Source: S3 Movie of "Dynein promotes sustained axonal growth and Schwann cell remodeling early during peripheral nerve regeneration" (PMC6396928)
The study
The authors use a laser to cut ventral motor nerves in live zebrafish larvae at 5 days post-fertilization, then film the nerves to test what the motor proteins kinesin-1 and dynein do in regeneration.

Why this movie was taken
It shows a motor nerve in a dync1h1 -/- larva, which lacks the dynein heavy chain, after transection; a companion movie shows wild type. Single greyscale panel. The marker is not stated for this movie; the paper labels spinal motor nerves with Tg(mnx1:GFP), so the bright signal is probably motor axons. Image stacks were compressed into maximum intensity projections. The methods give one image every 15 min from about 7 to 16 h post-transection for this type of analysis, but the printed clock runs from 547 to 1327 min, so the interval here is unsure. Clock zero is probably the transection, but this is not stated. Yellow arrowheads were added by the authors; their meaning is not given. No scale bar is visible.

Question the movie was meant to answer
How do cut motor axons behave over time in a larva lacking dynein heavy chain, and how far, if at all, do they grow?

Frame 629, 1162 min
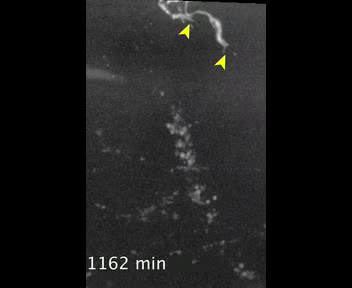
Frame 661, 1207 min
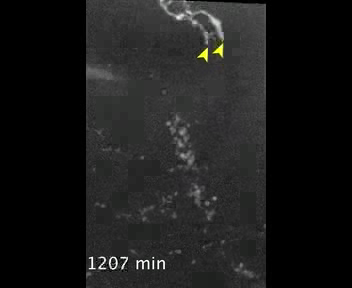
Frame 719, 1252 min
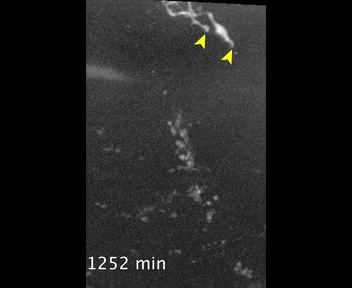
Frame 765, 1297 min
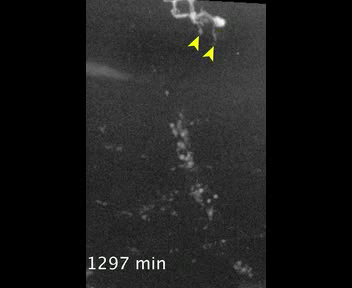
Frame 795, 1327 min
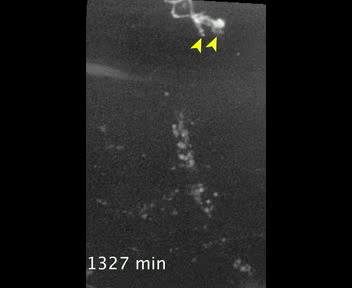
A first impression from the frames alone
A swelling forms in the leading axon's shaft while its tip is still extending; the distal part is lost and the swelling becomes the lasting bulb. The frames show the end of the leading axon swelling at 1222 min. At 1237 min a long thin process extends beyond the swelling and turns back toward the old path. At 1252 min the segment up to the turn is thick and the swelling is bright. By 1267 min only a thin tail remains, and by 1282 min only a round bulb, which then stays nearly still to 1327 min. The swelling therefore precedes withdrawal by two or three time points and coexists with active extension, so it is not simply cytoplasm collected by a collapsing tip. Inference: cargo or membrane brought outward by kinesin may accumulate when dynein cannot return it, leaving the distal segment poorly supplied or prone to contraction. Alternatives are folded branches, or a bulb of the kind also seen on off-path wild-type processes in the companion movie. An earlier swelling at about 997-1027 min dispersed, so swelling alone does not commit the axon to retract.

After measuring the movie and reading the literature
Swelling behind a growing axon tip before retraction
In one regrowing motor axon of a fish lacking dynein, a long-standing swelling behind the tip enlarged while the tip was still reaching out, and the axon then shortened to a bulb; the paper already describes this kind of swell-then-retract behaviour, and one axon in its normal-fish movie looks similar.

The question was whether a regrowing motor axon without dynein swells in its shaft before its tip withdraws, and whether that is unusual. The tests that would settle the cause (cytoskeleton and cargo labels in this axon, z-stacks, many mutant and sibling axons) cannot be run on these files. The one test that could be run, whether swelling size predicts the next length change, came out against it (rho -0.12, p 0.57, 24 steps of one axon).

The sequence is real in outline, in one axon. At 1222 min the swelling enlarges (peak 1080 to 1387). At 1237 a thin process reaches 39 px beyond it and hooks back. By 1252 the axon has shortened from 59 to 42 px, and by 1282 a round bulb remains. Enlargement comes before the longest extension, so the bulb is not merely what a collapsing tip left, although brightening during shortening fits some collection.

The story is less clean than first written. Shortening has begun by 1252, so the lead is one to two time points. The swelling is not new: a bright region sits at nearly the same place from 982 min, and at 1012 it was already a ball that later elongated. Of four enlargements, one ended in the bulb; the one at 1132 was larger than that at 1222 and did not. The final bulb sends out another tail at 1297. The second axon touches the swelling at about 1237 but is clear of it at 1252-1267, when it is brighter; self-folding cannot be excluded.

Similar shapes occur in two of five other movies, one example each. In mutant S5 an EB3 blob lies behind a longer actin process and then moves back. In wild-type S2 an off-path swelling with a tapering tip becomes a stable ball with an intermittent tail. S1, S4 and S6 did not show it. The shape alone is not evidence for loss of dynein.

The paper describes this kind of event: dynein-mutant growth cones that extend, arrest at engorgement and retract, in 22 of 37 axons (Fig 5E-H). I judge the S3 event most likely a case of that (inference, about 70%). The late S3 sequence and the wild-type bulb are not described.

Cargo piling up without dynein is plausible, since zebrafish lacking Jip3 have lysosome- and pJNK-filled terminal swellings. Nothing in S3 marks cargo and the wild-type example weakens it, so it stays undecided. Interest is low: the phenomenon is largely in the source paper and not clearly mutant-specific.

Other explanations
1. Generic stalled off-path process, not dynein-specific (about 50%, compatible with the best explanation). For: 1 of 1 lower off-path process in wild-type S2 is a swelling with 15-23 px of tapering process at 563-623 min, 8-9 px at 638-653, then a ball with an intermittent thin tail up to about 908. Against: one process is no rate comparison, and in Fig 5M the retracting class is much smaller in siblings.
2. Outward cargo accumulating because dynein cannot return it (about 15% as the main cause). For: zebrafish jip3 mutants have lysosome- and pJNK-rich terminal swellings (PMC3585007). Against: no cargo label; the ball at 1012 became elongated again by 1042; a wild-type process looks alike.
3. Branch overlap or folding in the projection (about 10% for the whole event; more likely a contribution at 1237). Against: brighter at 1252-1267 with the second axon clear. Self-folding not excludable without the z-stack.
4. Cytoplasm collected by the withdrawing tip (about 10% as full cause, likely contributor after 1252). Against as full cause: enlargement at 1222 preceded the longest extension at 1237. For as contributor: peak rises 1360 to 1713 during 1237-1267.
5. Focus, brightness or compression artefact (under 3%).
The percentages for 1 and 4 overlap with the best explanation and do not sum to 100.

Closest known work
Nearest: PMC6396928 (source, opened): same mutant and nerve, engorgement arrest followed by retraction; differs in using actin/EB3 labels. Left as new: only that in one S3 axon the swelling stands for hours, enlarges before a last extension, and that one wild-type process looks alike. Others: PMC3585007 (opened at passages): zebrafish jip3 loss, swollen terminals from failed dynein-linked retrograde transport; differs in uninjured lateral-line axons, no swell-then-retract sequence in the passages read. PMC3907036 (opened at passages): XMAP215 knockdown in Xenopus, normal outgrowth speed but spontaneous myosin-dependent retraction; no shaft swelling in the passages read. PMC6718271 (opened at passages): zebrafish ret mutants, truncated axons without retraction. PMC7347967 (opened at passages): review, lamprey bulb-like tips. PMC7896009 (search abstract only): retrograde mitochondrial transport in zebrafish neurons.

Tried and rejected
A fixed-window disc and distance-transform measure: its total includes the second axon and its width maximum jumped to that axon at 1297, so I relied on the path-based profile. A first wild-type bulb measure was captured by arrowheads and repeated with them masked; values after about 908 min jump to neighbouring axons and the 773 min tail may include a faint fragment, so these are not used. Swelling size as a predictor of the next retraction: nothing (rho -0.12, p 0.57; low power, one axon). A size threshold for final withdrawal: contradicted by the larger, non-terminal peak at 1132. Overlap with the second axon as the whole explanation: rejected.

